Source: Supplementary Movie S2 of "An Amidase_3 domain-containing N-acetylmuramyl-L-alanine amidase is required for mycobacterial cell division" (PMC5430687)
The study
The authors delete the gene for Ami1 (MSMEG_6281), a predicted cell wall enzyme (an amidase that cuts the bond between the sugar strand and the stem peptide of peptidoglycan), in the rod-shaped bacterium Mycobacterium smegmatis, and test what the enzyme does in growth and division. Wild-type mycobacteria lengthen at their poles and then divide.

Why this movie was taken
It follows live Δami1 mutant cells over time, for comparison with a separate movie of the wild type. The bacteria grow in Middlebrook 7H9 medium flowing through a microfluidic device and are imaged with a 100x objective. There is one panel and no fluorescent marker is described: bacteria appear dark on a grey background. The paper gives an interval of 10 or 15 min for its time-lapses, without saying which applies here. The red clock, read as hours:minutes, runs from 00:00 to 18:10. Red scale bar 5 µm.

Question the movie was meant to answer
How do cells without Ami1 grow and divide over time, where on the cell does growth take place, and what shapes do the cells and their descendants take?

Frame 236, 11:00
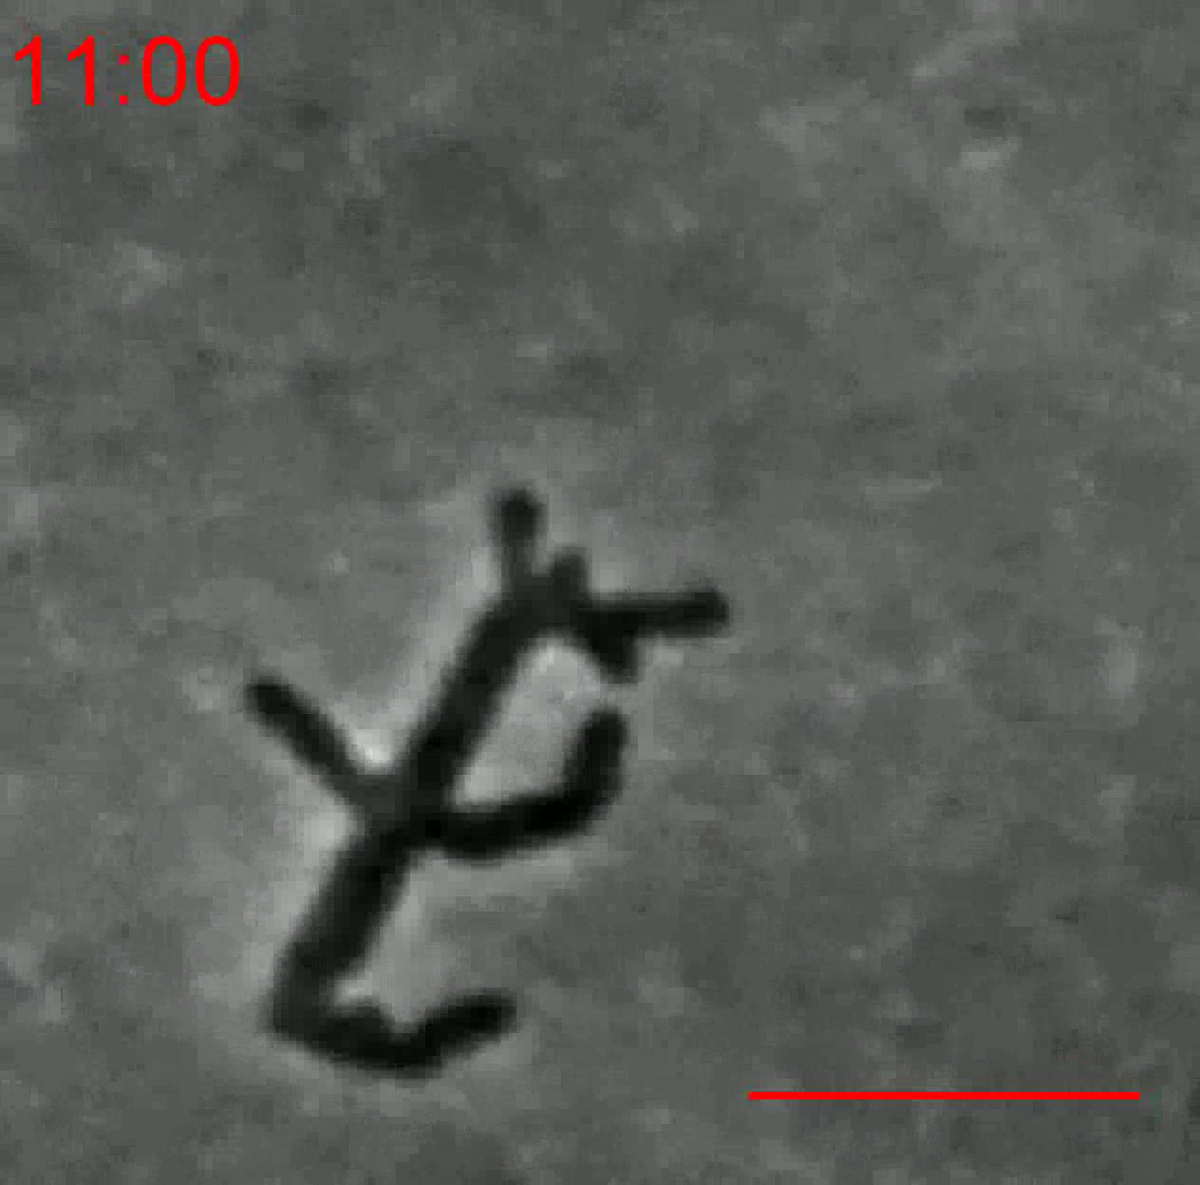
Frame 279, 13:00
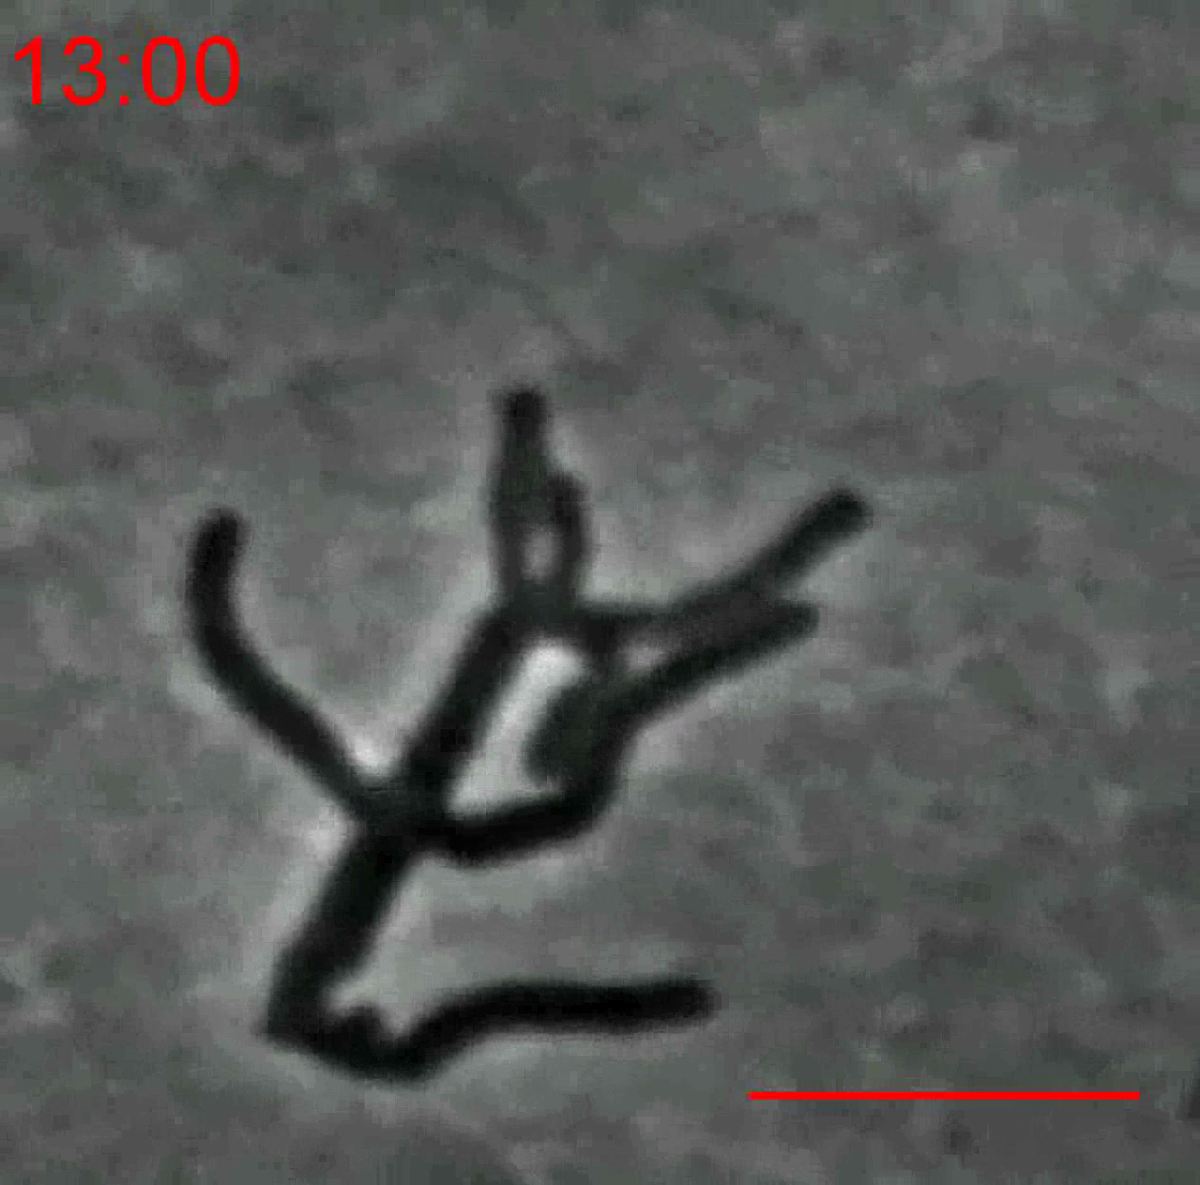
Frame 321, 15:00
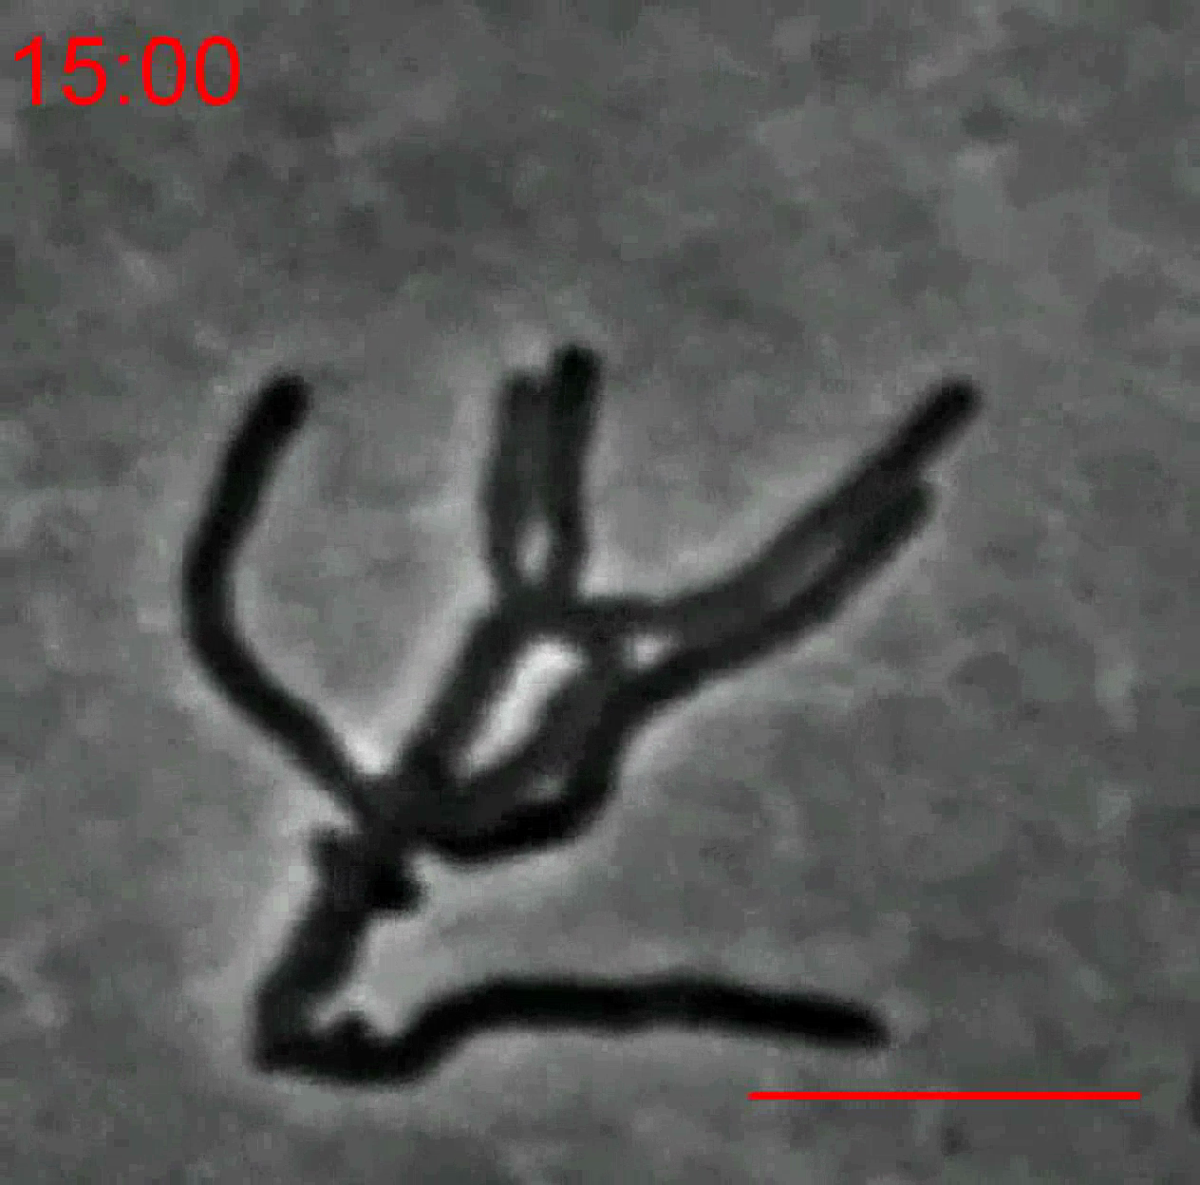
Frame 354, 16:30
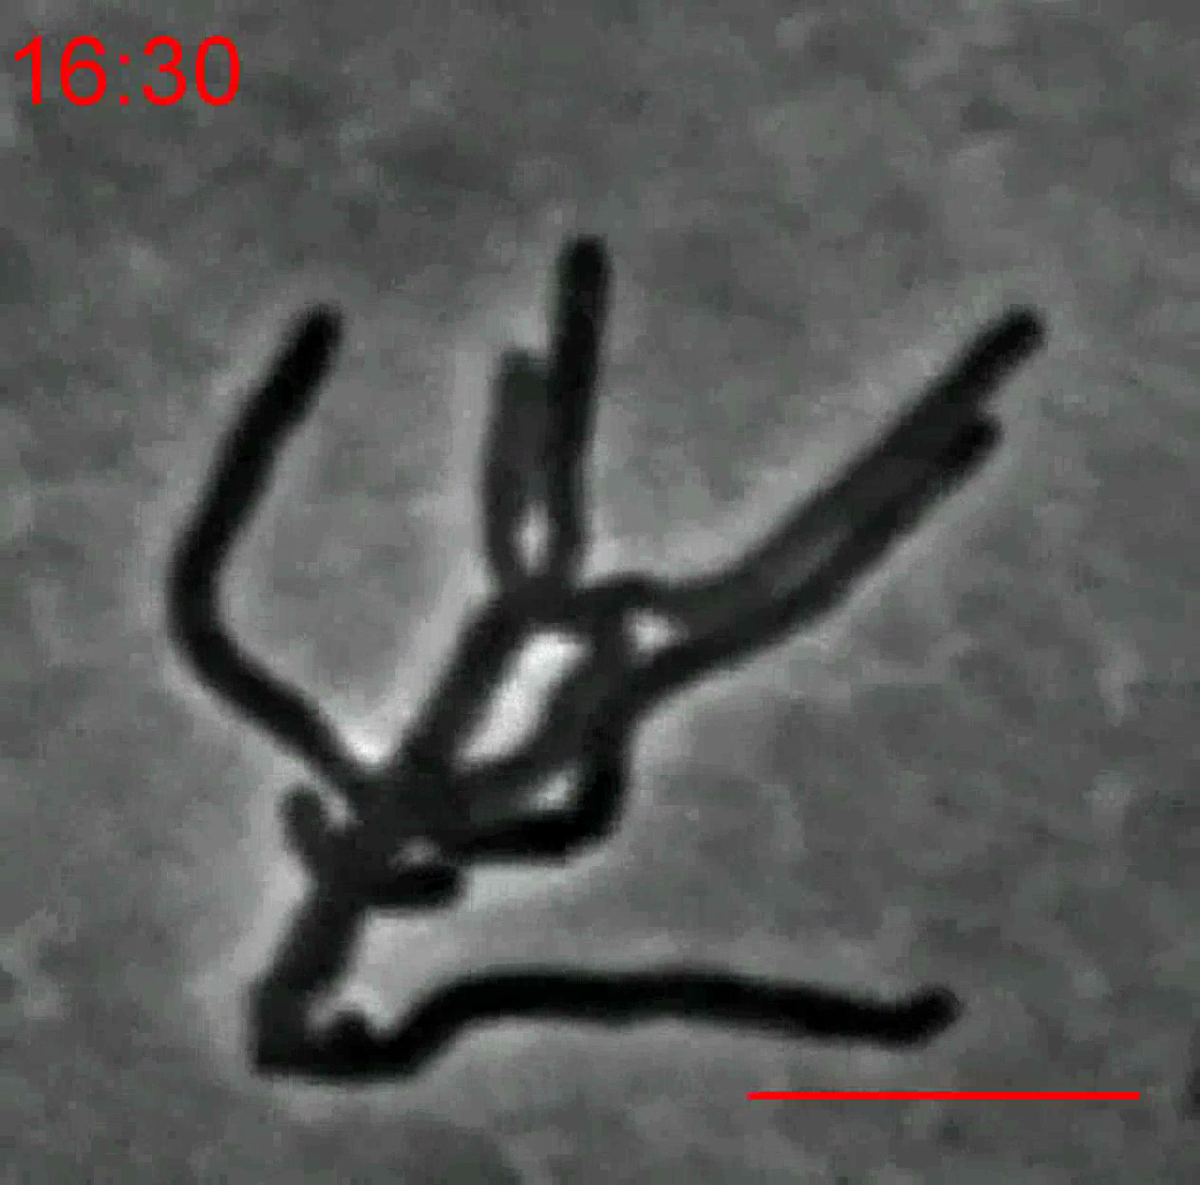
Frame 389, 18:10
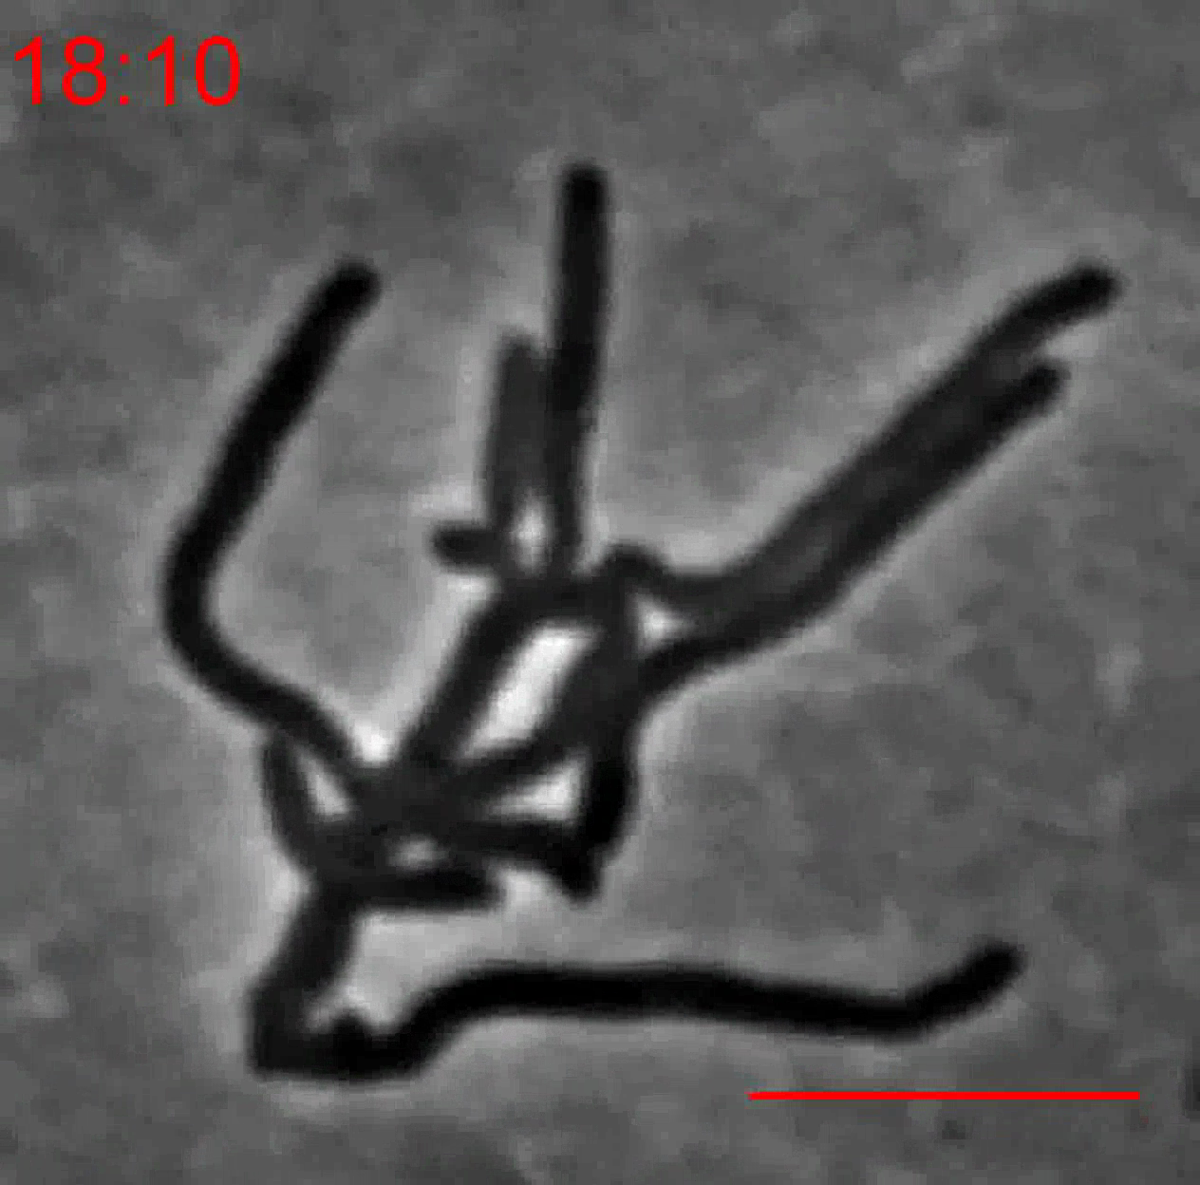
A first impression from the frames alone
The enclosed tip vanishes at the junction just before a trunk bump appears roughly in line with its path. The enclosed outgrowth grows toward the central junction, reaches it by about 14:00, and no free tip is then traceable. By about 14:20-14:30 two bumps appear on the trunk just beyond. The bump next to the thin central branch lies close to the straight extension of the enclosed arm, at a distance a tip growing about 1 um per hour could nearly cover. There are three readings: the tip slid over or under the trunk and emerged, making the second 'opposed pair' partly a coincidence; the tip stalled on contact; or its push stressed the trunk and helped open a growth or division site. The last would be mechanically triggered branching.

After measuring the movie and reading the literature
Bud appears beside a collision, probably by coincidence
In one branching mutant bacterium, a growing arm ran into the cell's trunk just as two side buds started nearby; the first bud lies in line with the arm but started about an hour too early to be the arm's own tip, and the pair looks like this mutant's ordinary side budding.

Two tests that would settle this cannot be run: there is no z-stack to follow the arm tip and no septal or DivIVA marker under the bumps. The case is one event in one cell.

Mycobacteria lacking the amidase Ami1 often fail to split their septa and bud sideways. Here one arm grows inside a loop formed by the trunk, a hooked branch and an upper branch, heads for the trunk junction and disappears just as two bumps rise on the trunk beyond. The first reader asked whether the tip passed through, stalled, or triggered the bumps by pushing.

Most of the observation stands. The movie holds 110 distinct images, 10 min apart by its clock. The tip advances at 1.2 um/h and should touch at about 13:56; the gap is shut at 14:00. No tip is traceable beyond the junction by 18:10. The bump beside the thin branch lies on the tip's line, 158 against 161 degrees.

The arithmetic behind a crossing fails. That bump leaves its baseline at 13:50-14:10 and the opposite bump follows 10-30 min later, whereas the tip needed 1.3 h for the remaining 1.6 um. Both bumps sit at one level with outlines continuous with the trunk, and a crossing would not explain the second.

A push is harder to dismiss. Onset and contact agree within a frame or two, and the trunk just below shifts by about 0.06 um. Three of the five buds formed after arms began to meet are near a tip meeting in time. Against it, about 6 of 11 bud events precede any contact, 2 more have no tip meeting them, and only 1 of 3 tip meetings is accompanied by trunk buds (by eye). The junction and upper trunk show no clear step, and slight swelling may predate contact.

Outside this cell, Fig. S6 shows a staggered opposed pair with no collision, and DivIVA movies show a focus before a bud with no tip touching it. The paper attributes such buds to DivIVA at uncleaved septa or on the side wall; RipA depletion gives branches next to septa in 91% of cases.

The best reading is an ordinary lateral bud pair coinciding with a collision (about 85%; mechanism inferred). One difference remains: the first pair was staggered by hours, this one by minutes. Mechanically timed budding stays possible at 6-8%. Absolute rates are uncertain, because Fig. 2's clock for this cell runs about 2.5 times faster, but the comparison of tip speed with arrival does not depend on it.

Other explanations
1. Tip slid over or under the trunk and emerged as the left bump (about 4%). For: alignment within 3 degrees; no free tip seen after 14:00. Against: onset about 1 h or more too early; left bump protrudes at 0.29 um/h against 1.2 um/h for the tip (measured along a fixed normal, so it understates a bump that later curves); no explanation for the right bump, 43 degrees off line. Untested: z-stack or label.
2. Contact stress opened or timed a primed bud or division site (about 8%). For: onset within about 10 min of contact; trunk centreline below the site shifts 4-5 px (0.06 um) leftward from 13:40 to 14:30; the enclosed outgrowth also appeared near an earlier tip meeting, probably the redirected stub but a contact-born bud is not excluded. Against: 1 of 3 tip meetings is accompanied by trunk buds and about 8 of 11 bud events have no tip meeting; junction and upper-trunk edges show no clear step at contact; possible slight swelling at 13:10-13:40 is pre-contact; bumps lie 1.3-1.6 um from the contact point; budding itself could bend the trunk. Untested: force, and collision-bud rate across lineages.
3. Focus or drift artefact (about 3%). Against: bumps persist and grow for 4 h, after registration.

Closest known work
Nearest opened: PMC5430687 (source): same mutant, same kind of lateral bud, opposed pair in Fig. S6; the collision is not discussed. What is left as new is only the timing coincidence of one collision with one pair of buds.
PMC2262848 (opened by keyword): RipA-depleted M. smegmatis forms branched chains, 91% (203/223) of branches directly next to septa. Same kind of branching after loss of a septal hydrolase; different enzyme, no collisions in passages read.
PMC3297577 (opened by keyword): Streptomyces branch sites arise from DivIVA foci split off tip foci. Same bud logic; different organism, no contact trigger in passages read.
PMC4371639, PMC6613077 (abstracts only): fungal tips respond to touching obstacles; response of the tip itself, not a bud on the struck cell.
PMC6978421 (abstract only): initiation of new-pole growth in mycobacteria; no collisions in the abstract.
No paper on collision-triggered branching in mycobacteria was found in the searches made.

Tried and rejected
Darkening of the trunk axis at the bump site as a pre-contact precursor: suggestive from 13:30, but the site was as strongly dark relative to its neighbour at 11:00 and grey values approach zero, so not relied on. Edge probes for a push at contact: no clear step, jitter of several px. Ridge tracing of the arm after contact failed, locking onto the hooked arm. The left-notch probe became invalid once the bump crossed it at about 15:00. Edge kymograph of the first central pair was noisy, so its stagger is by eye. Bud and collision counts are by eye and unblinded. Movies opened: S1, S4, S5, S7, S8; S3, S6 and S9 were left unopened (five-movie limit).

